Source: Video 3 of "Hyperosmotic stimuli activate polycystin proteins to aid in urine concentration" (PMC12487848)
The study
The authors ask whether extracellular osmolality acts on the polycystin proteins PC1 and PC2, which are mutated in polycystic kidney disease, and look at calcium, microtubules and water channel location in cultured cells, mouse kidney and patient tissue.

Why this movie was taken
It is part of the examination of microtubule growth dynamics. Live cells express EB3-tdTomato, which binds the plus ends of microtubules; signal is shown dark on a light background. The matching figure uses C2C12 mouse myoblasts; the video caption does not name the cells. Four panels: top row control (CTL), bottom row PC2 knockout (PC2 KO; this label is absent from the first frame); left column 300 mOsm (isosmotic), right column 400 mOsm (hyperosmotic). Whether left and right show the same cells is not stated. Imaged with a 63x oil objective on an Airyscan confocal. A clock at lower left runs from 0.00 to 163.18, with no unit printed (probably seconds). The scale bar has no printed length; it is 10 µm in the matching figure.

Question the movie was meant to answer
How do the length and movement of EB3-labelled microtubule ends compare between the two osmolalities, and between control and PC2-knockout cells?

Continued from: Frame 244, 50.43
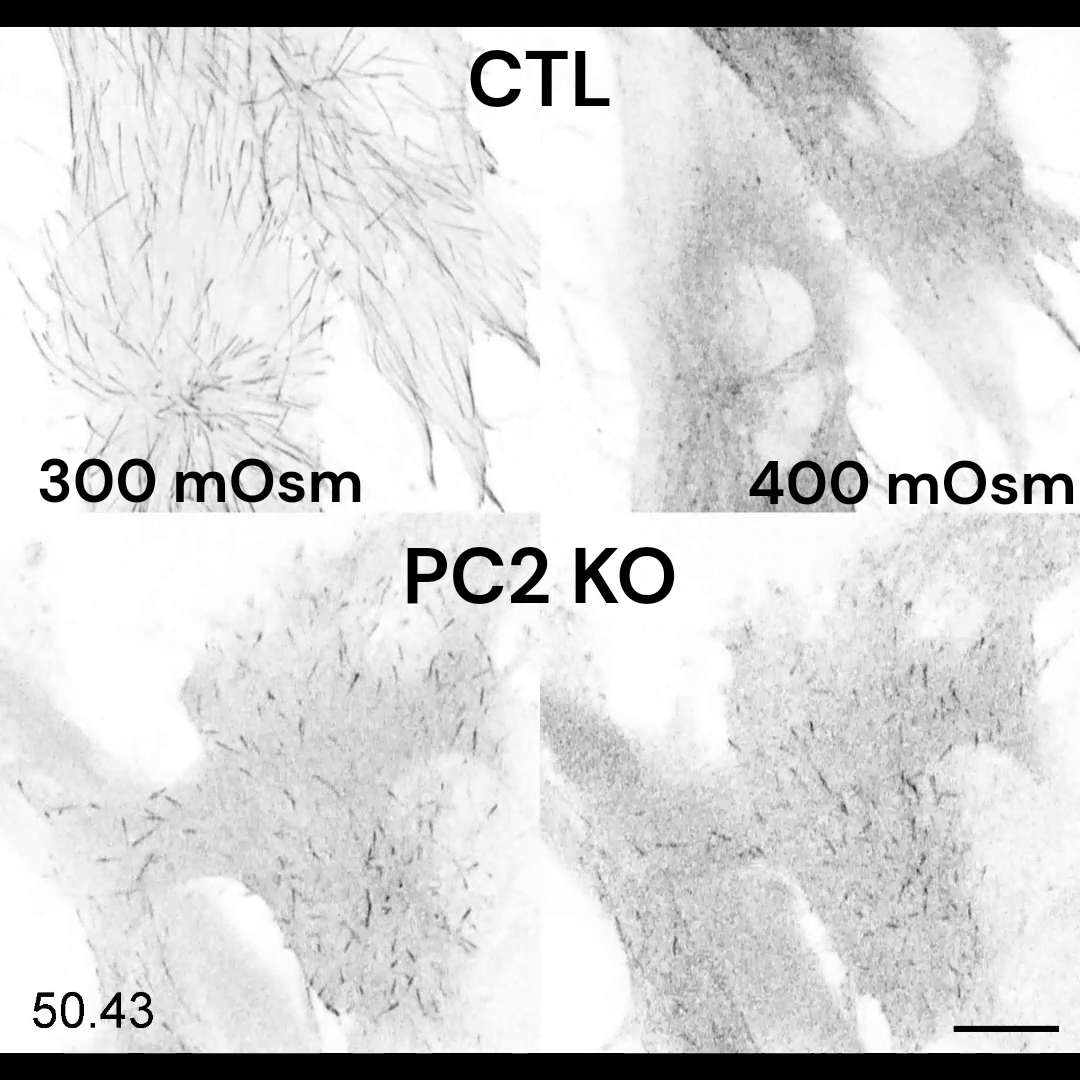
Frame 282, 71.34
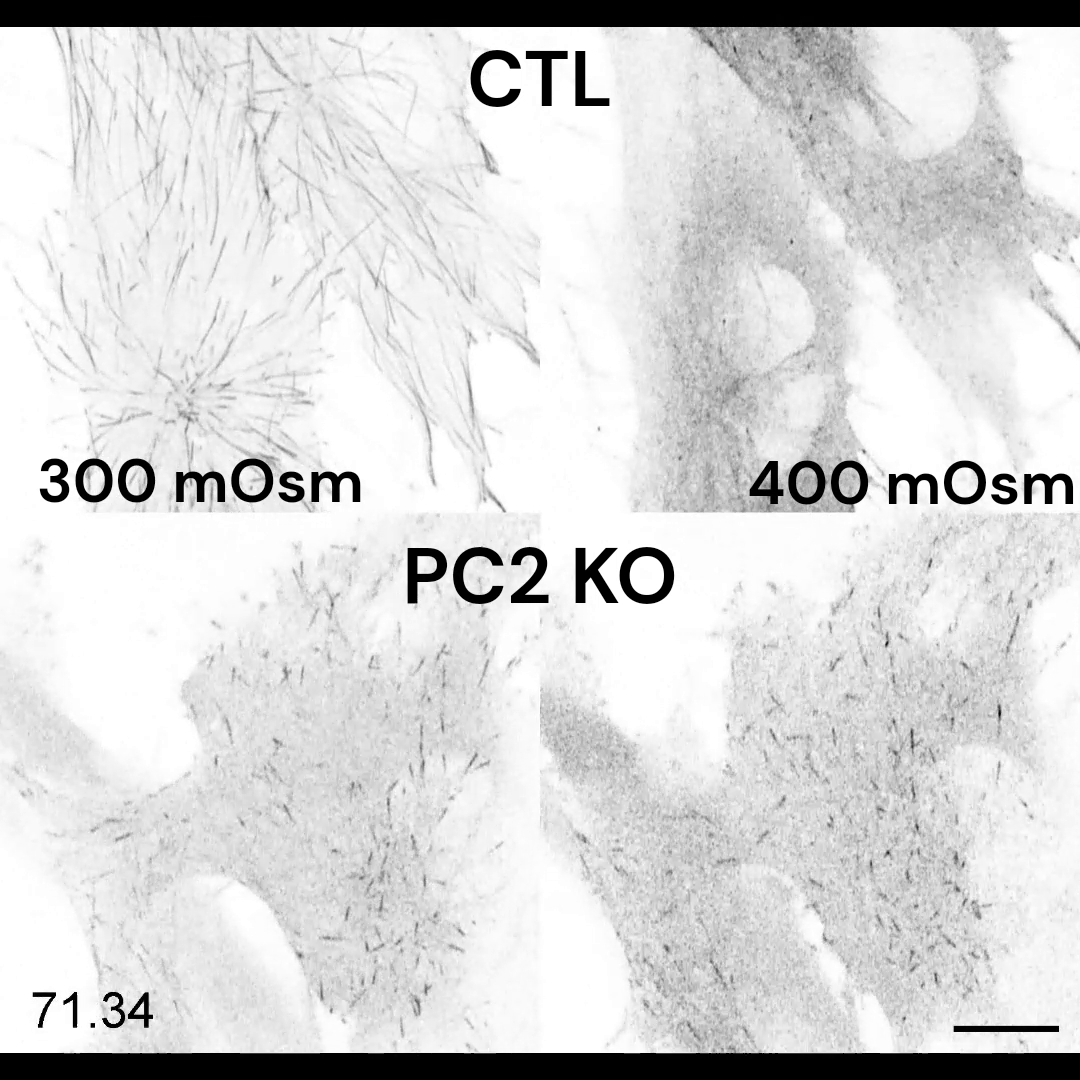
The growing plus ends hold a steady state: isosmotic control cells and both knockout panels keep replacing EB3 comets, with no clear drift in their abundance or length. In knockout cells at 400 mOsm, comets thin out and reappear in the strip beside the cleft more than once, leaving few there by 71.34. This supports repeated use of that route, with growth arriving irregularly or passing in and out of focus.

Isosmotic control cells keep both radial foci as the surrounding streaks are replaced. Streaks along their process margins stay in place for about 21 s, if the clock is in seconds, while ends near the focus, at about 0.2 µm/s, would advance some 4 µm. The marginal streaks are therefore probably EB3-coated older lattice or successive ends on shared bundles.

The same reasoning applies to control cells at 400 mOsm, whose faint lines beside and across the nucleus remain fixed in diffuse EB3 and probably mark surviving stable microtubules. Growth continues around them: sparse short comets still advance, mostly away from the perinuclear region, at about 0.1 µm/s.

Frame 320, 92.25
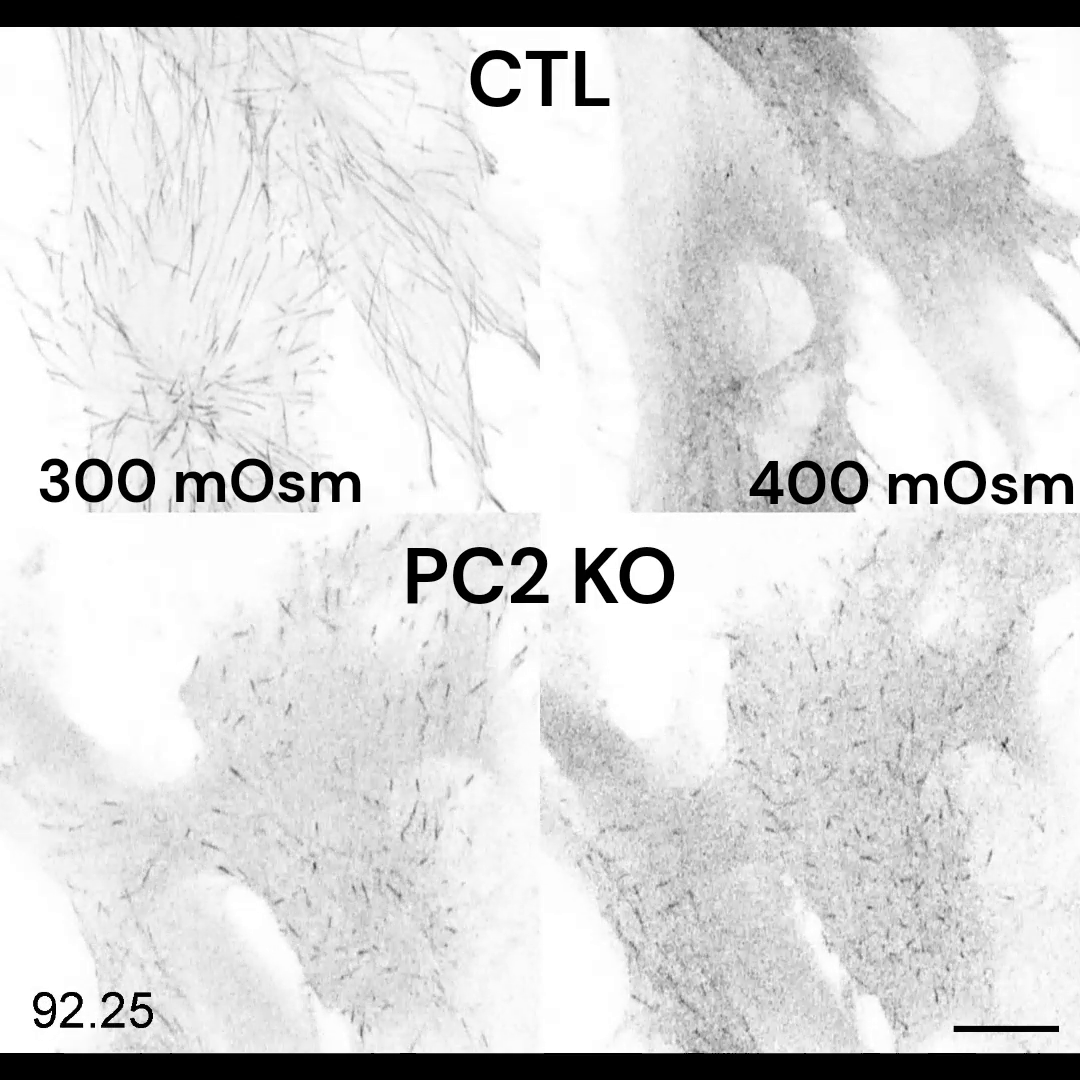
Plus-end growth stays in the same steady state, and the difference between conditions neither recovers nor deepens over these 21 clock units. Control cells at 400 mOsm keep their outlines, diffuse EB3 and fixed faint lines across the nucleus. Their response was therefore probably set before recording began, with no sign of adaptation on this timescale.

Isosmotic control cells still send ends outward from the lower focus. Many streaks close to it are discrete and roughly 2–3 µm long if the bar is 10 µm, shorter than those in the processes. These are safer to read as single caps, so the control–knockout difference in cap length is probably smaller than the longest streaks implied.

Knockout comets remain short at both osmolalities. At 400 mOsm, some come to line the curved border of a pale region, probably a nucleus, as though growing microtubules are guided around it. Their changing contrast again fluctuates, giving no evidence of lasting EB3 loss.

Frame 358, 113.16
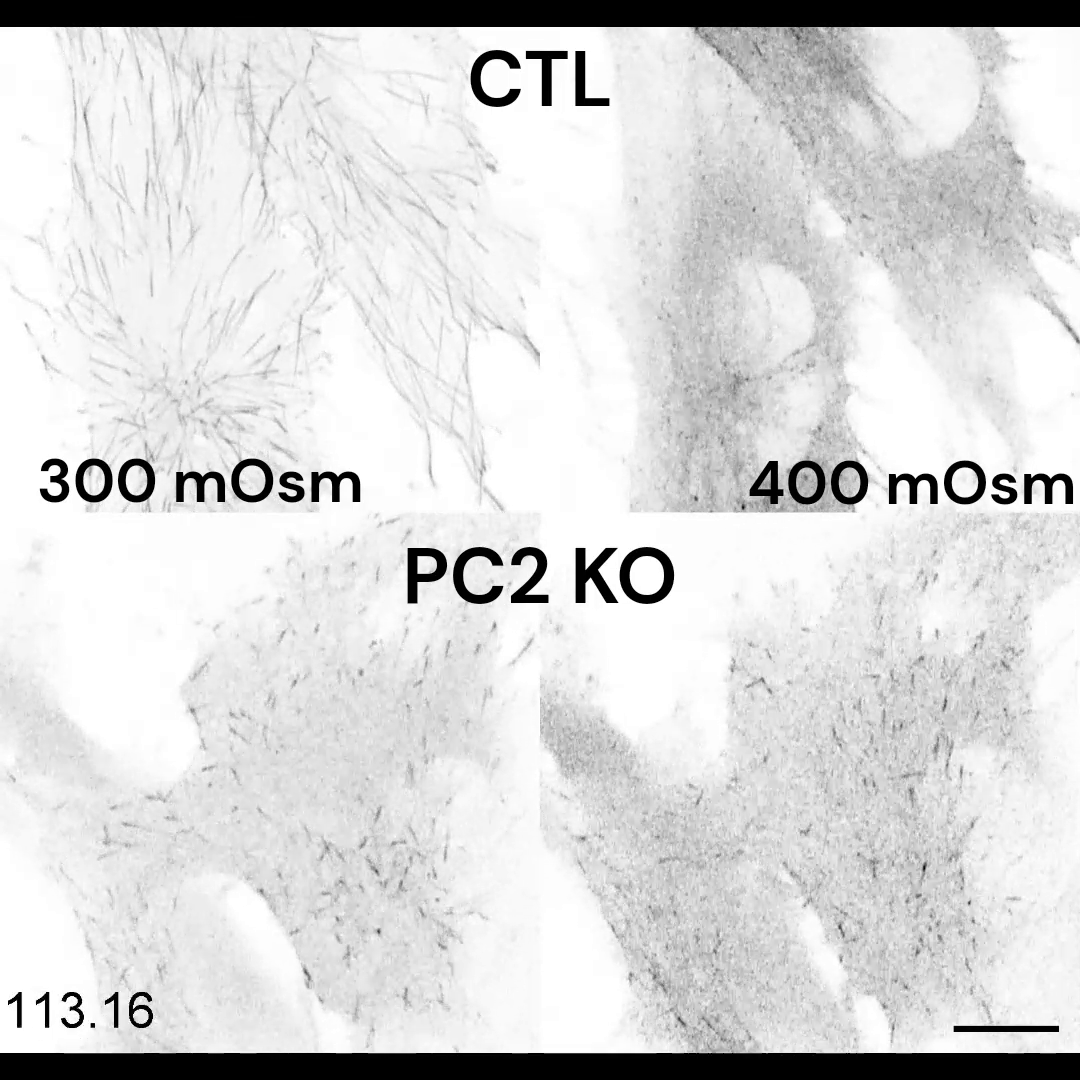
Plus-end growth continues at steady state, but in the isosmotic knockout cell it is spatially uneven. Over the second half of this interval, short comets gather in one part of the cell body, reaching about 30% more than at the interval's low point, and many around its edge point outward, while the cytoplasm above stays sparser. Nearly all comets that can be followed run away from this region, which supports a growth centre there. Knockout cells therefore probably still organise microtubules radially while each end carries a short cap, although the centre itself remains unresolved.

At 400 mOsm, knockout comets keep changing position and also run mostly outward from the matching region of the cell. Many beside the pale, probably nuclear region now run parallel to its border. That fits growth guided around the nucleus, with no sustained loss of comets.

Isosmotic control cells retain their radial foci as nearby streaks grow outward. In control cells at 400 mOsm, fixed faint lines still run from a darker spot beside the nucleus and across it, while sparse short comets advance slowly, mostly away from that spot. Some lightly EB3-coated lattice and some radial growth therefore probably survive.

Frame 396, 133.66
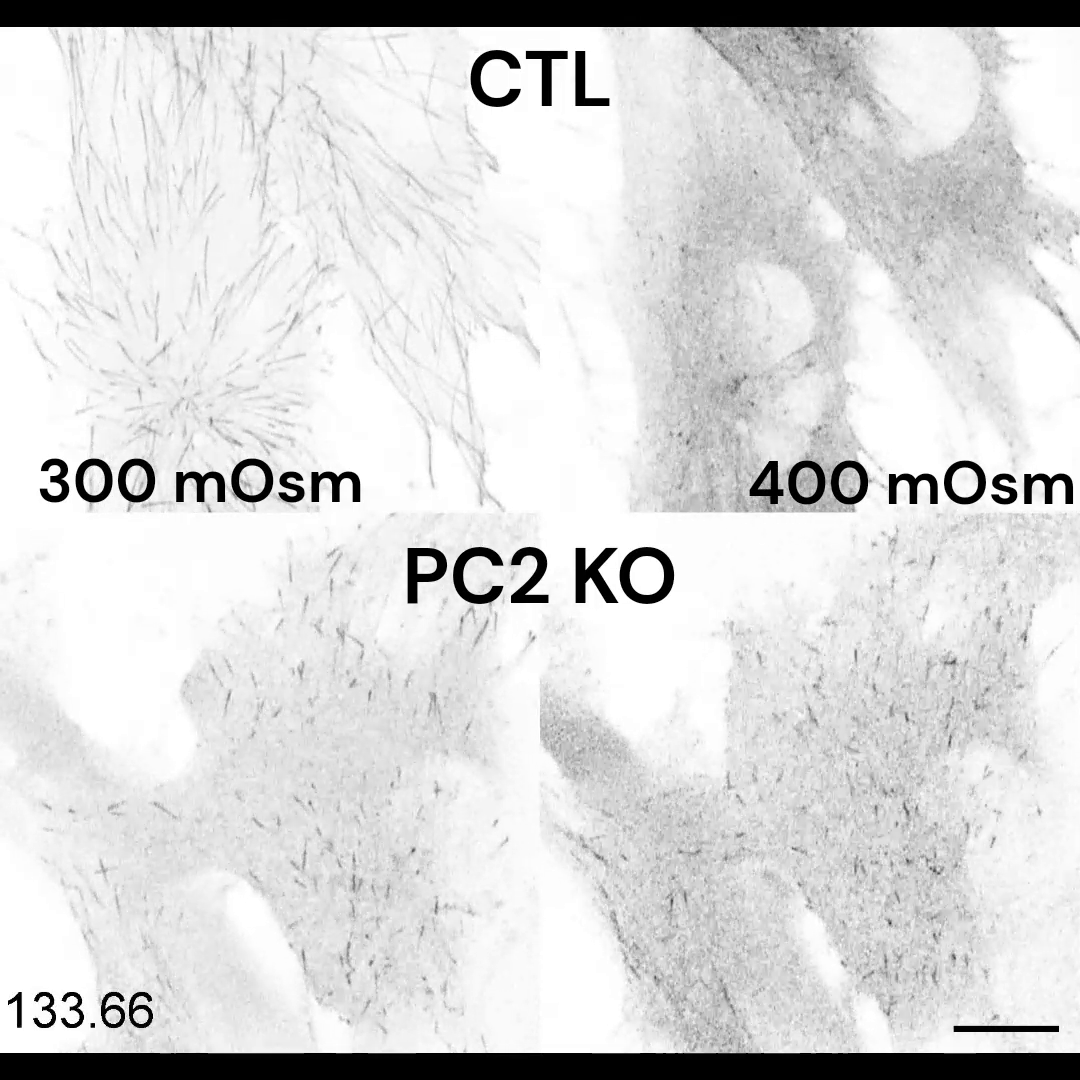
Growing plus ends in the isosmotic knockout cell redistribute without their caps lengthening. Near 120 the clustered comets spread into a ring of mostly outward-pointing ends; the lower cell body then thins, and by about 134 comets are numerous there again. Comets that can be followed run outward throughout the interval, so the cell grows radially. A single burst is not required: the swings in comet number are no larger than chance would give with so few comets, and focus may contribute.

At 400 mOsm, knockout comets remain abundant and short, advancing at about 0.3 µm/s if the clock is in seconds. Some run across the bridge of cytoplasm above the cleft near 130. Several now lie over the pale, probably nuclear region, so its border does not confine growth as strictly as I suggested; those ends probably pass above or below the nucleus.

Isosmotic control cells keep sending discrete streaks outward from the lower focus. Control cells at 400 mOsm retain diffuse EB3 and fixed faint lines beside the nucleus. Their sparse short comets still creep forward at about 0.1 µm/s, with no sign of recovery.

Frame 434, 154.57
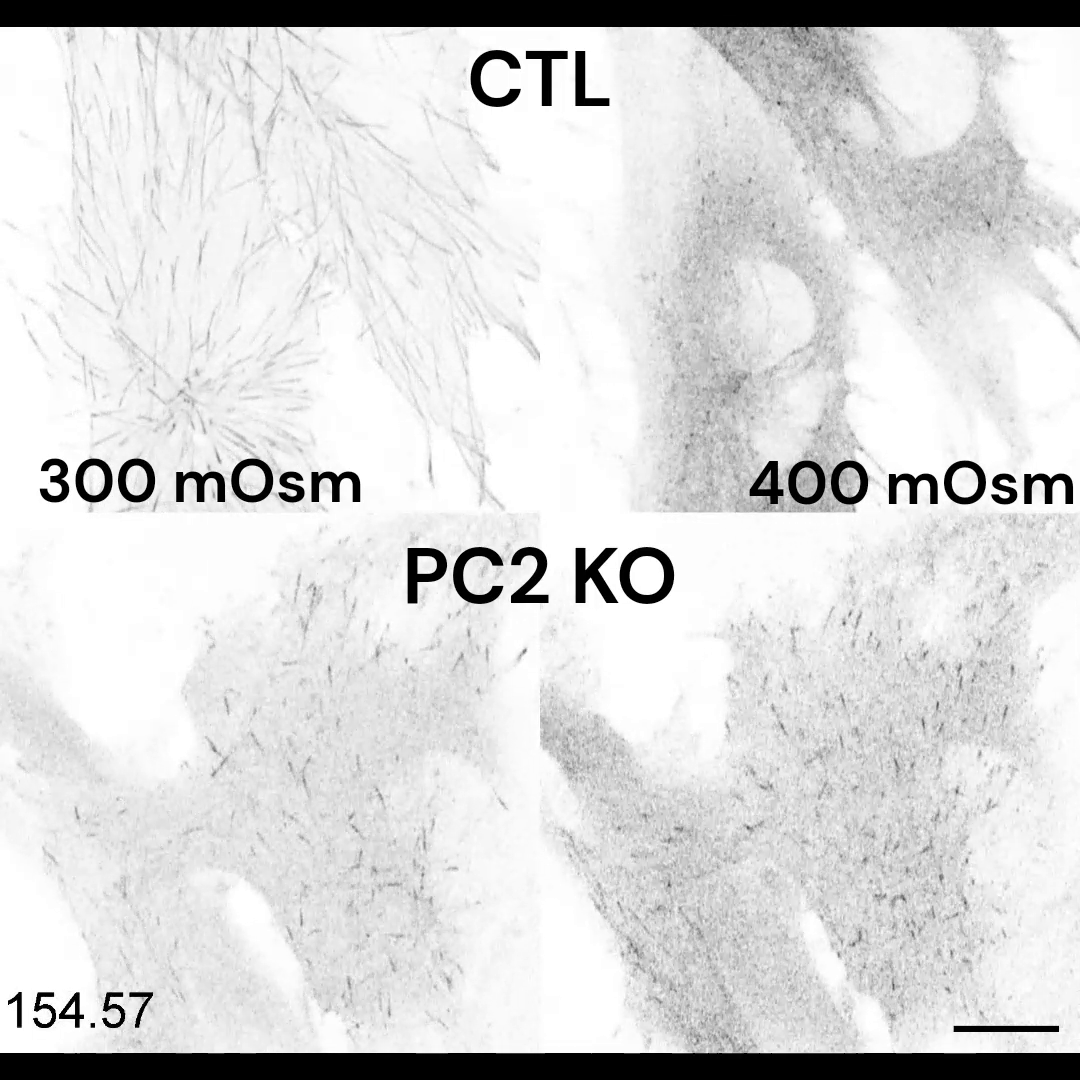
Growing plus ends in knockout cells at 400 mOsm become somewhat more directionally ordered over this interval. Comet alignment in the upper cell body loosens until about 140, then tightens until about 153, when many lie nearly parallel and steep; they still do at 154.57. About nine in ten comets followed in this part of the cell travel toward its upper margin, away from the probable growth centre, whether alignment is loose or tight. Hyperosmotic knockout cells therefore sustain outward growth, perhaps along existing microtubules. Several comets fan across the pale, probably nuclear region near 151 and thin out by 154.57, again consistent with ends passing over or under the nucleus.

Isosmotic knockout comets are numerous in the lower cell body through about 141, then thin out there, while most ends keep growing outward. This looks like fluctuation around steady radial growth. Comets stay short at both osmolalities.

Isosmotic control cells keep renewing streaks around the lower focus. Control cells at 400 mOsm retain diffuse EB3 and the same fixed lines, with sparse, slow, short comets and no recovery.

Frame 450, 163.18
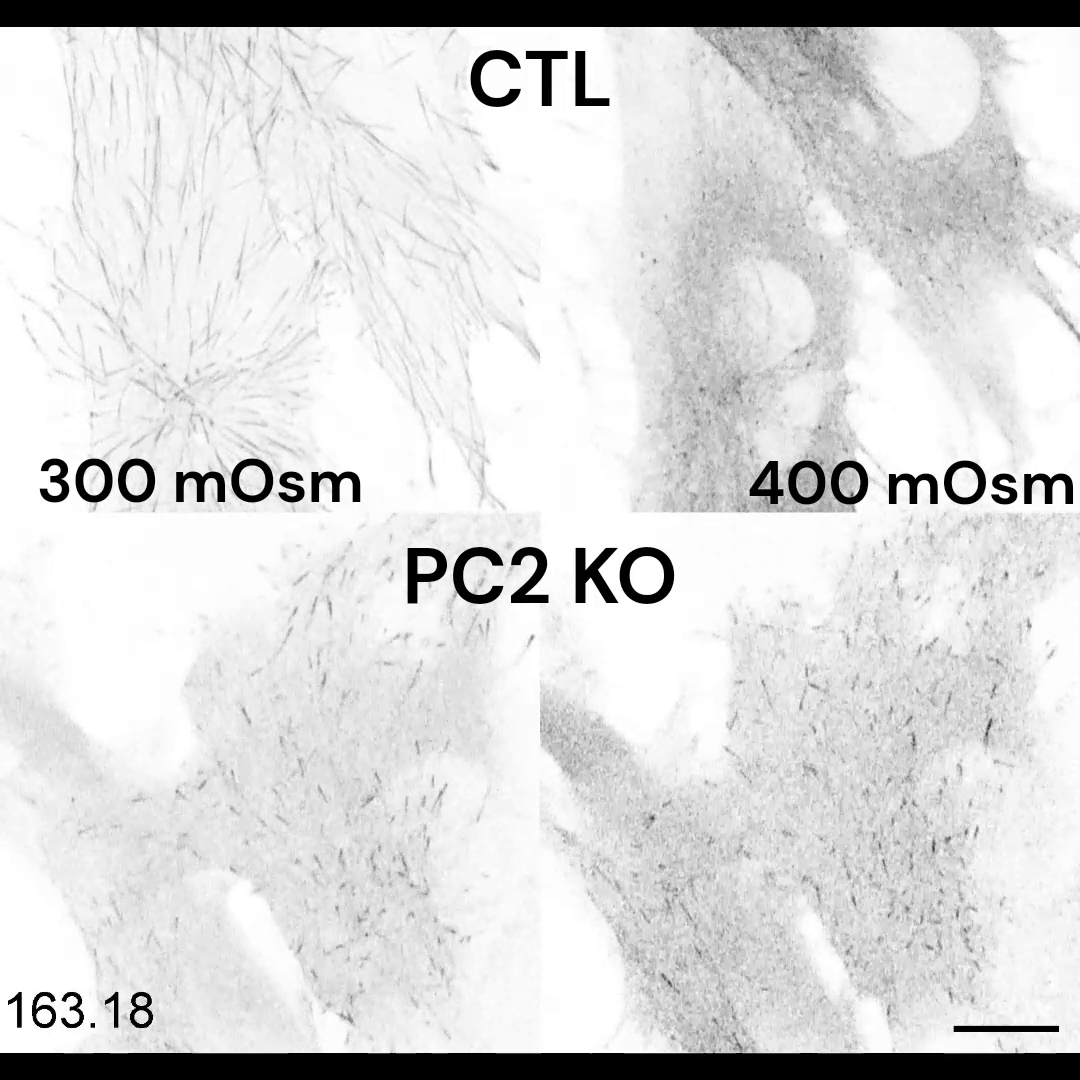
Plus ends in knockout cells at 400 mOsm keep growing, but the alignment I described at 154.57 was short-lived. Between about 159 and 161 many comets in the upper cell body lie across one another, and by 163.18 the order has barely returned. Individual orientation therefore fluctuates as ends are replaced, while most ends still head toward the upper margin.

In the isosmotic knockout cell, comets keep growing outward from the lower cell body, with only small swings in number. Isosmotic control cells keep renewing streaks around the lower focus. Control cells at 400 mOsm end as they began, with diffuse EB3, fixed faint lines and sparse short comets that advance slowly.

Overall, hyperosmolality is associated in control cells with far shorter, less distinct comets and slower growth, from about 0.2 to 0.13 µm/s if the clock is in seconds. Knockout cells show neither change: their comets stay short and advance at about 0.27 µm/s in isosmotic and 0.30 µm/s in hyperosmotic medium. PC2 may support long caps in isosmotic medium and the osmotic response, but one field per condition cannot exclude expression differences, and the two control planes probably differ in focus.

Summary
Microtubules grow by adding GTP-tubulin at their plus ends. EB3 marks the young cap as a comet and leaves as the lattice matures. The conditions differ from clock 0.00, and the contrast persists to 163.18. The unit is probably seconds.

Isosmotic control cells send long streaks outward from two foci, probably centrosomes. Each streak near the lower focus has a sharp leading front and a slowly fading tail, so these are moving caps. Streaks along process margins stay put for at least 21 units and may be EB3-coated older lattice. Streaks and cytoplasm dim in parallel by about two thirds, which fits bleaching.

Control cells at 400 mOsm hold mostly diffuse EB3 and faint fixed lines. Sparse short comets still advance, mostly away from a spot beside the nucleus that matches the isosmotic focus. Outlines match the isosmotic panel, so they are probably the same cells, already changed before recording began.

PC2-knockout cells make short, numerous comets at both osmolalities. About nine in ten comets that can be followed run outward from one region beside the nucleus, at matching places in the two panels. Local clustering and alignment come and go, within what chance would give for comet number.

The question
The movie answers this for one field per condition, assuming seconds and a 10 µm bar.

Length: isosmotic control comets are longest, about 2 µm across the bright part (middle half 1.5–2.8 µm), with longer streaks in the processes. At 400 mOsm the control's comets shrink to about 0.8 µm, near the smallest size the image can resolve. Knockout comets are about 1 µm at both osmolalities, so their length shows no clear osmotic effect.

Movement: median speed of ends that could be followed is about 0.21 µm/s in isosmotic control and 0.13 µm/s at 400 mOsm, against 0.27 and 0.30 µm/s in knockout cells. Hyperosmolality therefore goes with slower growth in control cells and no slowing in knockout cells. Growth rates of about 0.14–0.18 µm/s were measured in C2C12 cells elsewhere (PMC1971230).

Limits: one field per condition cannot separate PC2 loss from expression differences. The main control nucleus is visible only at 400 mOsm, so the control planes probably differ, whereas the knockout planes match. Fast but dim ends at 400 mOsm could be missed. Needing PC2 for the osmotic response remains an inference.

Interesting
1. Isosmotic control caps are long although growth is no faster than in knockout cells. EB3 falls to half over roughly 7 s of growth behind a control end, against about 2 s in knockout cells; about 2 s of EB3 decoration was measured in another cell line (PMC8606533). Lattice maturation may be slower with PC2, since slowing GTP hydrolysis lengthens EB3 comets in vitro (PMC7018511), or EB3 expression may differ. Confidence is moderate for the difference, low for the cause. Test: match EB3 levels, restore PC2 and fit comet decay.

2. At 400 mOsm control cells keep slow, radial growth with little EB3 on each end. In vitro, high salt removes EB1 from the lattice but leaves tip tracking (PMC2761489), which fits loss of long tails with surviving specks, but knockout comets persist, which argues against salt alone. Confidence is low to moderate because focus differs. Test: image labelled tubulin with EB3 in focal stacks through the change to 400 mOsm, then wash out.

3. Knockout cells keep a radial growth centre at both osmolalities, so PC2 loss shortens comets without visibly disorganising the array. Confidence is moderate. Test: co-label the centrosome and Golgi, then track comets.

